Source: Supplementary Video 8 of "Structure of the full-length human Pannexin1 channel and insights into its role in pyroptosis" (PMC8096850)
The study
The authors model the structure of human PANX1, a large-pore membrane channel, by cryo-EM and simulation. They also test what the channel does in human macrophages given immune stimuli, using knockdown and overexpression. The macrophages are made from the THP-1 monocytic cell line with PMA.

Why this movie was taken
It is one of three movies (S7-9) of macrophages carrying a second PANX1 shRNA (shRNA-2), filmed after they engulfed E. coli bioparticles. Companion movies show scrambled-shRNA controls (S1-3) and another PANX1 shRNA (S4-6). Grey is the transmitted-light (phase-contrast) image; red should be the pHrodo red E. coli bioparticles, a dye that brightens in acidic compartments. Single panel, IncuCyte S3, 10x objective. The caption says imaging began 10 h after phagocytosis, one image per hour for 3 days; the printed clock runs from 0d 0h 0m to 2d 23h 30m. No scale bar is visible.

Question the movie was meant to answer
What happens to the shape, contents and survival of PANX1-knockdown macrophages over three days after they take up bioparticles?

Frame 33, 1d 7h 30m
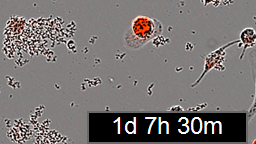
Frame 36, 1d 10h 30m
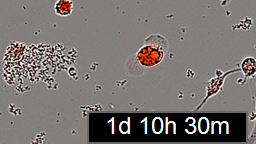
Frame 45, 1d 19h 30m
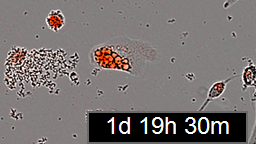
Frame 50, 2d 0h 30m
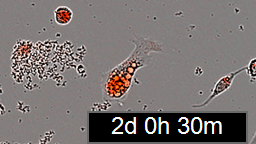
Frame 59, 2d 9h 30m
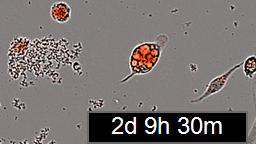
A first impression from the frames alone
The same cell, equally round, holds packed granular cargo early and large round compartments late. Seen: until 1d 3h30 the round cell is filled with small, tightly packed pHrodo cargo. After rounding again at 2d 12h30, at similar diameter, it shows large rounded pHrodo-bright compartments at several times, including 2d 14h30 and the end. The two round states act as a within-cell control, so flattening during the crawl cannot be the whole explanation for the larger compartments. Inference: cargo volume was repackaged by phagolysosome fusion, osmotic swelling or reduced fission without obvious cell swelling. Focus still matters, because compartments look small at 2d 17h30.

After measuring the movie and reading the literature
Fine cargo gathers into larger vacuoles over time
One macrophage with reduced PANX1, filled with swallowed bacterial particles, holds larger compartments on day 3 than on day 1 although it is equally round and wide both times; the paper's captions already describe such "growing vacuoles".

Limits first: no three-dimensional stack, membrane label or survival-matched control exists here, so cause is untested, and the main comparison rests on one cell.

That PANX1-knockdown macrophage, packed with pHrodo-labelled bacterial particles, is round for about 28 hours, crawls for a day and a half, and rounds up again at 2d 12h30. The first reader said its contents change from fine grains to larger round compartments at equal diameter. The pixels agree. The outline is about 26-28 px across in both states. Mean grain size rises from 3.9 to 4.8 px and the five largest compartments from 3.5 to 4.8 px, without overlap. The effect is modest, and a second version of the measurement overlaps slightly.

The change is gradual: texture coarsens within the early round phase, before crawling, and dips again at frames 44-50. Projected cargo area does not stay constant but is about 40% larger late (24% against the first ten hours), so repackaging alone is not shown. The second rounding coincides with an abrupt field disturbance and may be a handling response.

Focus is the main worry. Blurring early frames by 0.8 px brings their grain size close to late values, and stronger blur of both removes the gap. Plate specks are equally sharp, but they do not report the plane inside the cell. Crisp outlined discs argue against blur as the whole answer. Flattening cannot be the sole cause, though compartments look largest while the cell is spread.

The best clue to mechanism is one cell in S9, with the same shRNA: four large vacuoles become three and then two within four hours, and in both steps the areas nearly add, 69+21 to 92 and 75+41 to 115-117 px2. That looks like merging. Afterwards their summed area falls from 276 to about 200 px2, so steady swelling is not supported there. In S8 no merge was resolved; fusion is an inference.

Enlarging vacuoles are visible in 3 of 3 other knockdown movies opened and 0 of 2 scrambled ones, but the scrambled loaded cells die early. This says nothing about PANX1 beyond survival.

The source already reports the core finding: captions for S4-9 say knockdown cells become "filled with growing vacuoles", and Fig. S10 plots retained signal and cell size. Lysosomes merging into giant vacuoles when PIKfyve is lost or inhibited is known. What remains is a small within-cell check and two apparent merges, not a new phenomenon.

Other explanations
1. Focus or sampling plane explains all (about 20%). For: 0.8 px blur of early frames nearly reproduces late grain size; 1.8 px removes the gap; hour-to-hour variation. Against: plate specks unchanged; outlined discs, not smear; enlargement in 3 of 3 other knockdown movies.
2. Flattening alone (under 10%). For: largest circle is 8.0 px in frames 51-61, 5.8 when round again. Against: still larger than early when equally round.
3. Swelling without fusion. For: cargo area up in S8; growth before the S9 merges. Against: S9 count drops, and S9 area falling after frame 27. A contribution is possible; untested.
4. Pure repackaging at constant cargo volume (about 10%). For: volume never measured; rim blur may inflate late area. Against: projected area rose.
5. PANX1-specific effect or generic fate of surviving overloaded macrophages: cannot be separated, because the scrambled cells die.

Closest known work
Nearest: PMC8096850 (source; opened): same movies, growing vacuoles stated; no vacuole sizes, fusion or shape control.
PMC11171791 (passages opened): PIKfyve-mutant zebrafish macrophages enlarged with giant vacuoles identified as fused lysosomes. Same look; different gene, no bioparticle load.
PMC8610251 (passages opened): lysosomes become fewer and larger when PIKfyve is inhibited. Same logic; acute drug, not phagolysosomes over days.
PMC9203271 (passages opened): macropinosome shrinkage needs ASOR chloride efflux; ASOR is also on phagosomes. Supports the ion-driven size rival; not PANX1.
PMC8863609 (passages opened): pannexin-1 contributes to P2X7-driven lysosomal leakage; no vacuole growth.
PMC5012892 (listing only): IncuCyte pHrodo method.
Left as new: one within-cell shape control and two apparent merges in one sister-movie cell.

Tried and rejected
Fixed-disc granulometry across movies: S9 read high (4.84 rising to about 7), so the measure detects visible vacuoles; S1 stayed at 4.55-4.69. S2 tracking failed (mask took most of the field) and late S7 track was lost; both judged by eye. S4 shows no clear rise in the central disc (5.18, 5.14, 4.88, 5.26, 5.36) because its vacuoles are peripheral, so S4 is visual evidence only. S9 segmentation fails at some later frames (for example 47). A check gave no output and was rerun as a check. Rejected: that only the crawl produced the change; that cargo extent stayed constant.

